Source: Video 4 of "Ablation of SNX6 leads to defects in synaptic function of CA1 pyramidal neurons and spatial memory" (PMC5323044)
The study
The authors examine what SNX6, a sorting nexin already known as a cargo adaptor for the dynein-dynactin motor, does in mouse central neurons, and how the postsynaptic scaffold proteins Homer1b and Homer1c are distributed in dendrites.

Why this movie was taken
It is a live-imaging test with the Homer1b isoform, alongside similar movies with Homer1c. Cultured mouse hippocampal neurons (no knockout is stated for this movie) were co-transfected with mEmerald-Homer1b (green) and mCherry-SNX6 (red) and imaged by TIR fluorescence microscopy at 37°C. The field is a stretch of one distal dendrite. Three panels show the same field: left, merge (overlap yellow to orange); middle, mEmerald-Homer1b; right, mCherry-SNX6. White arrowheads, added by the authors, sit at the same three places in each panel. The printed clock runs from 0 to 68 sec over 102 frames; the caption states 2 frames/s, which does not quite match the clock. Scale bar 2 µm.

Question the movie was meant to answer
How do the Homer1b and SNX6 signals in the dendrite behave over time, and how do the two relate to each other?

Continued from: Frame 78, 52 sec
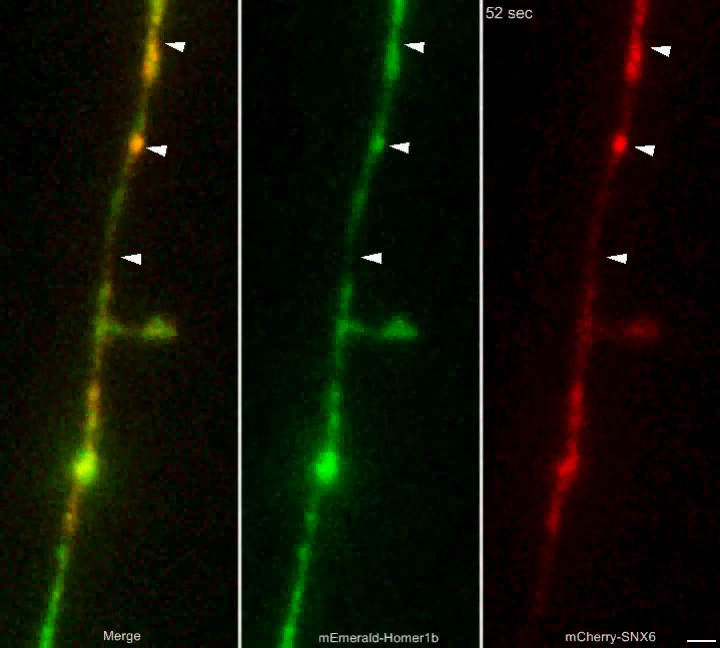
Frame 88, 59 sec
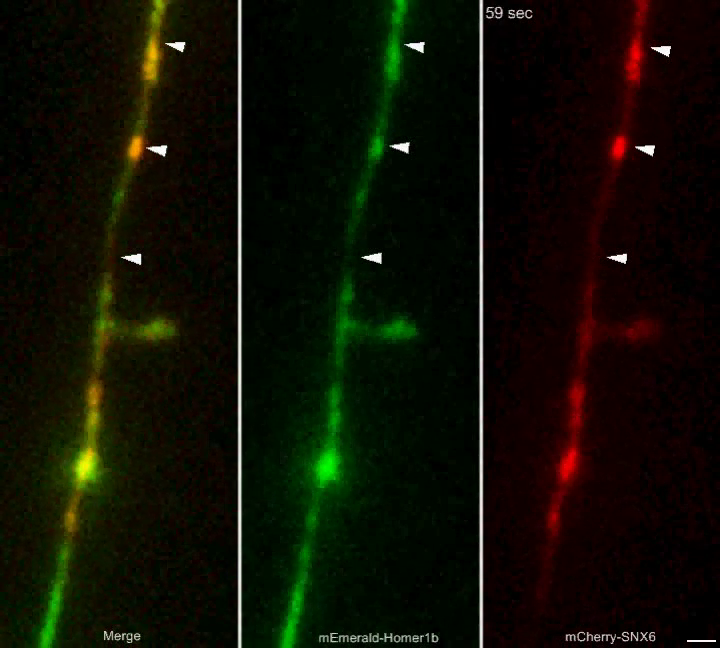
The SNX6 carrier keeps switching direction at the second arrowhead, and Homer1b stays with it. SNX6 recovers the whole slip within a second, by 53 sec, slips back roughly 0.7 µm by 55 sec, then returns to the arrowhead by 57 sec and stays there to 59 sec. The weaker Homer1b peak follows each step while the large cluster stays put, adding support for a shared carrier. Fast steps now occur in both directions, which weakens the earlier contrast between sudden slips and slow recoveries and fits opposing motors better than a simple recoil, though an elastic tether remains possible. From other work, vesicles carrying both dynein and a kinesin show such pauses and reversals without added regulators (PMC10662051).

Beyond the large cluster, SNX6 is spread at first and more compact by 58 to 59 sec. SNX6 at the cluster itself is about a tenth brighter by 59 sec, perhaps from neighbouring membrane joining it, without a matching Homer1b change. The third arrowhead still receives no distinct carrier.

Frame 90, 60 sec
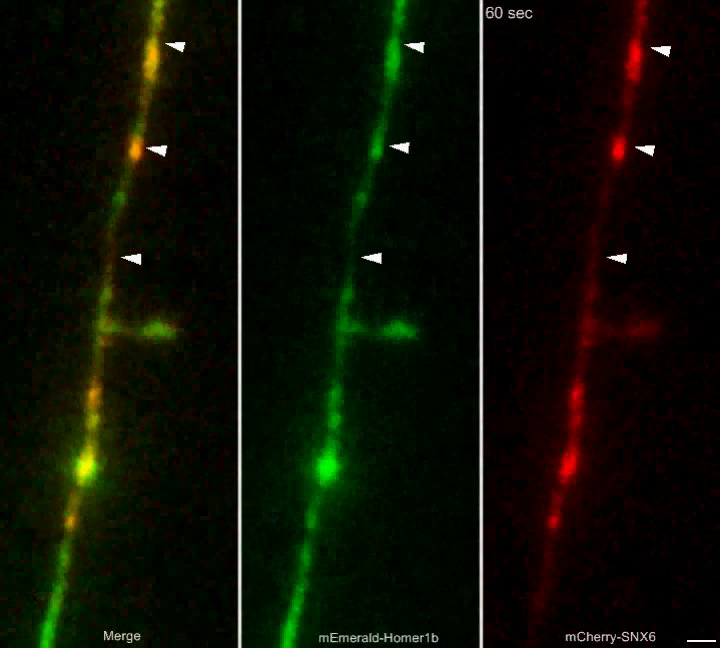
The SNX6 carrier makes no clear step in this second. It stays at the second arrowhead with the weaker Homer1b peak still on it, both within about 0.15 µm of where they were, so its confinement continues without a new test of joint movement.

Elsewhere the membranes look better defined: SNX6 between the spine-like protrusion and the large cluster separates into beads, its spot beyond the cluster tightens, and the SNX6-poor Homer1b punctum between the lower two arrowheads is slightly clearer at its old site. Distant parts of the dendrite sharpen at once, and the compressed image is refreshed at this moment, so image quality or focus explains this more simply than simultaneous condensation at each site. Some of the earlier loosening and regathering beyond the cluster probably has the same cause. The punctum's constant position still supports a persistent, fixed Homer1b assembly. Nothing distinct reaches the third arrowhead.

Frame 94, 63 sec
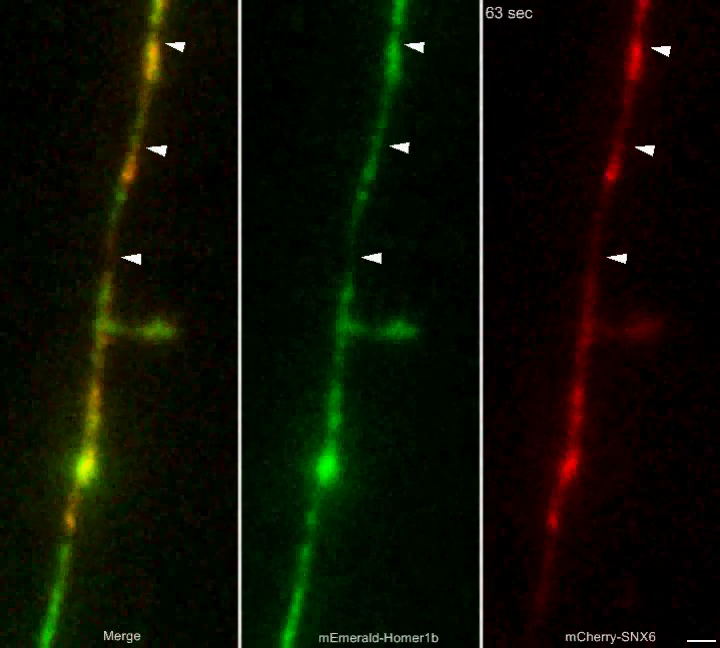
The SNX6 carrier breaks out of its confinement at the second arrowhead and runs toward the third, and Homer1b leaves with it. It first slips back about 0.35 µm toward the first arrowhead and waits there until 62 sec. By 63 sec it has jumped roughly 2 µm, past the arrowhead. The Homer1b peak disappears from its old site and reappears, drawn out along the shaft, beside the displaced SNX6. The large cluster and the SNX6-poor Homer1b punctum ahead stay fixed, so the dendrite itself has not shifted. This joint departure is the test set at 29 sec, and it strongly supports a shared carrier.

An average of about 2 µm/s over this step fits microtubule motor transport, though recoil of a strained tether may have added to it. The bright leading end with a dimmer trail could be an endosome stretched under pull, but movement during the exposure would also smear it. After more than 30 sec of shuttling, one motor set has probably won or a tether has let go; dynein is not shown directly. The third arrowhead is still ahead.

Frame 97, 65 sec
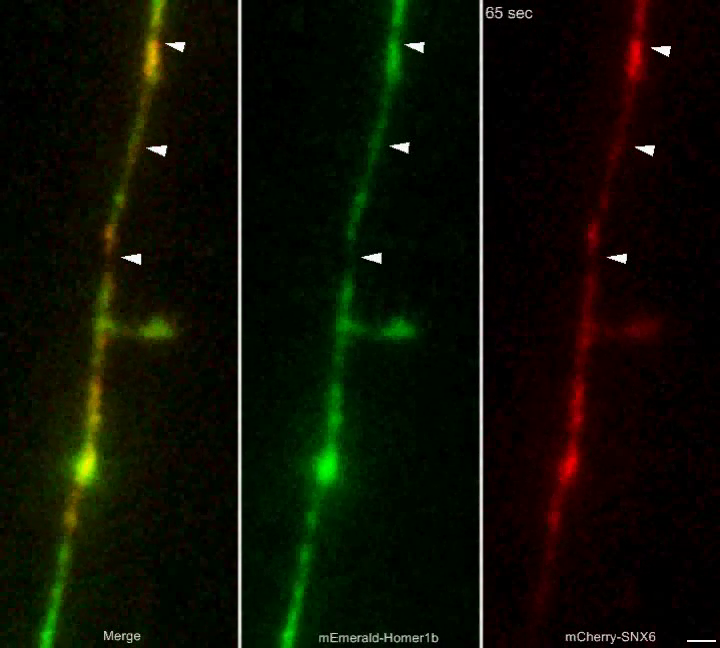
The SNX6 carrier continues its run toward the third arrowhead and passes the fixed Homer1b punctum, with its own Homer1b still on it. SNX6 advances about 2.7 µm by 64 sec and another 1.5 µm by 65 sec, stopping short of the arrowhead. At 64 sec the carrier's Homer1b blends with the punctum into one elongated signal. By 65 sec the two have resolved again: the punctum remains at its old site, and a weaker Homer1b peak lies farther on with SNX6. This strengthens the case for a shared carrier and suggests two Homer1b pools, one moving with SNX6 and one anchored.

About 4 µm of travel in 2 sec is too far for a recoiling tether to explain easily, so sustained microtubule transport is now more likely. The motor remains unidentified. A faint SNX6 trace near the punctum may be a trailing tubule, membrane left behind, or a smear from movement during the exposure.

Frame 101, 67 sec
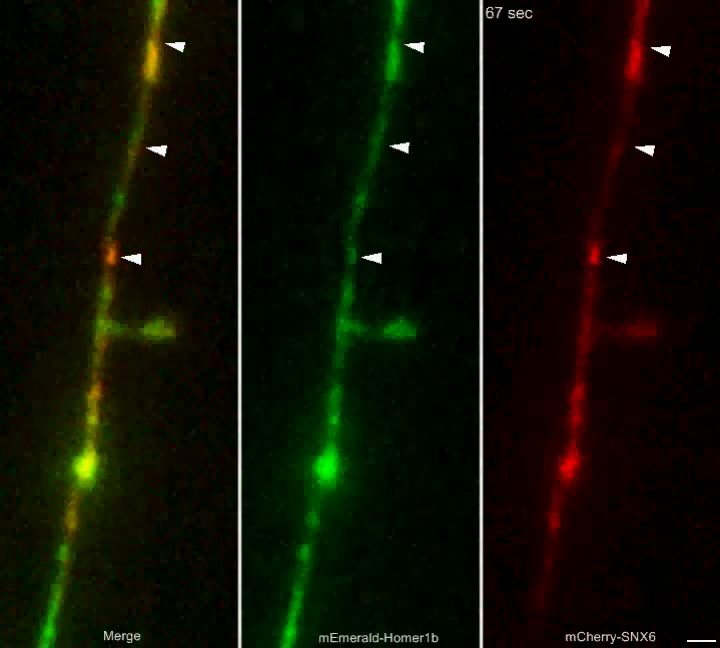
The SNX6 carrier slows as it reaches the third arrowhead, and Homer1b arrives with it. SNX6 advances about 0.6 µm by 66 sec and another 0.9 µm by 67 sec, well below its speed past the punctum, and is then a compact spot at the arrowhead. A weak but distinct Homer1b peak now sits on it, where Homer1b had been dim, while the fixed punctum and large cluster stay put.

The faint SNX6 trace near the punctum has faded as the spot became more compact. That favours a tubule drawn into the endosome, or simply less smearing at lower speed, over membrane left behind.

The likely carrier has now taken Homer1b past the first two arrowheads to the third in stop-and-go runs with the same net direction. Repeated joint movement makes chance overlap unlikely, but does not show direct binding or identify dynein. Most Homer1b remains in the shaft and fixed clusters, so this carrier moves only a small fraction.

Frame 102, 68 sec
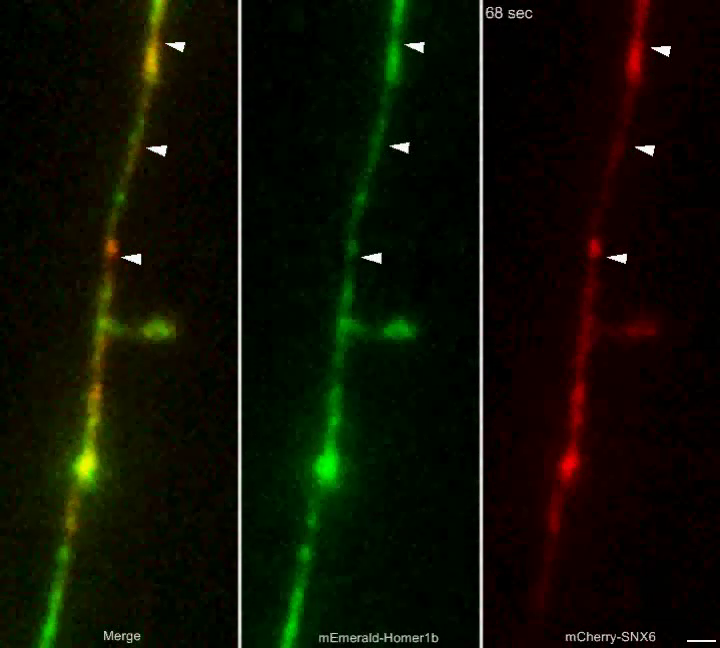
The SNX6 carrier does not stay at the third arrowhead: it slips about 0.6 µm back toward the second within a second, and Homer1b goes with it. SNX6 gathers into a tighter spot just short of the arrowhead, with the weak Homer1b peak shifted about as far, while the Homer1b punctum behind it, the large cluster and the spine-like head keep their places.

The reversal resembles the slips at the second arrowhead, so the carrier probably remains under opposing motors or an elastic restraint after its long run; one step cannot separate these, or identify dynein.

As the movie ends, repeated joint runs, pauses and reversals support Homer1b riding on an SNX6-bearing carrier in this dendrite. They do not show direct binding, or that SNX6 is needed for the movement, which would require its loss to be tested.

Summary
Dendrites supply synapses with scaffold proteins made in the soma or locally. From other work, SNX6 binds endosomal membrane and dynactin's p150Glued. In this dendrite, both proteins occupy the shaft. Homer1b is concentrated in a large cluster and a spine-like head that hold their positions throughout.

An SNX6 carrier, probably an endosome, with Homer1b aboard, is present near the field's edge from the start. It advances about 1 µm by 4 sec, withdraws by 9 sec, re-enters at 11 to 14 sec and creeps to the first arrowhead by 21 sec. It crosses a fixed patch there, is clear of it by 26 sec, and reaches the second arrowhead at 29 sec. It stays confined there until about 62 sec, shuttling by roughly 0.4–0.9 µm with Homer1b following. It then runs past a fixed Homer1b punctum, reaches the third arrowhead by 67 sec, and slips back about 0.6 µm by 68 sec. Runs of roughly 1–3 µm/s separated by pauses fit microtubule motor transport. There is one distinct image per clock second, so faster steps are not resolved, and speeds would double if the caption's 2 frames/s were right instead of the clock. The confinement could reflect opposing motors or a tether. Most Homer1b remains in the shaft and clusters.

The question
Homer1b and SNX6 move together on one likely carrier, while much of each protein stays in place elsewhere. The movie answers this clearly for that carrier. The entry and withdrawal (4–14 sec), the first run (26–29 sec), the joint reversals at the second arrowhead, and especially the departure and second run (63–67 sec) show it. Between 29 and 62 sec the two peaks change position together almost step for step, with no delay between them, while the Homer1b cluster stays fixed. Leakage of SNX6 signal into the Homer1b view is unlikely to explain this: beyond the large cluster SNX6 brightens strongly at 40 and 63 sec with almost no Homer1b change.

The broader relationship is answered only partly. This is one carrier in one dendrite, and overlap elsewhere is incomplete. The movie does not show direct binding, dynein as the motor, direction relative to the soma, or a requirement for SNX6.

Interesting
1. The carrier passes the fixed Homer1b punctum, and both remain afterwards (63–68 sec). It also crosses the SNX6 and Homer1b patch at the first arrowhead, which returns to about its earlier brightness (22–26 sec). This suggests separate mobile and anchored Homer1b pools. I am fairly confident of the separation, but small exchanges between them are unresolved. Photoactivating Homer1b on the carrier or at the punctum would test it.

2. The carrier stops for over 30 sec where faint SNX6 membrane was already present and became more distinct from 24 sec, and little SNX6 remains there by 68 sec. Membranes may dock or merge there and leave together. I am confident of the stop, but merging is uncertain. Two-colour pulse labelling of endosomes, with microtubule and actin markers, could separate merging from an obstacle or tether, and acute dynein or kinesin inhibition would test opposing motors.

3. Beyond the large cluster, SNX6 and some Homer1b shift 1.5 to 2 µm together between 3 and 5 sec, and SNX6 then stays near one site with a changing outline. This could be a second shared carrier that docks near a possible synapse. My confidence is low, because the signals are weak and several of the later outline changes coincide with refreshes of the compressed image. Uncompressed, faster imaging with a membrane marker and a postsynaptic marker would test it.

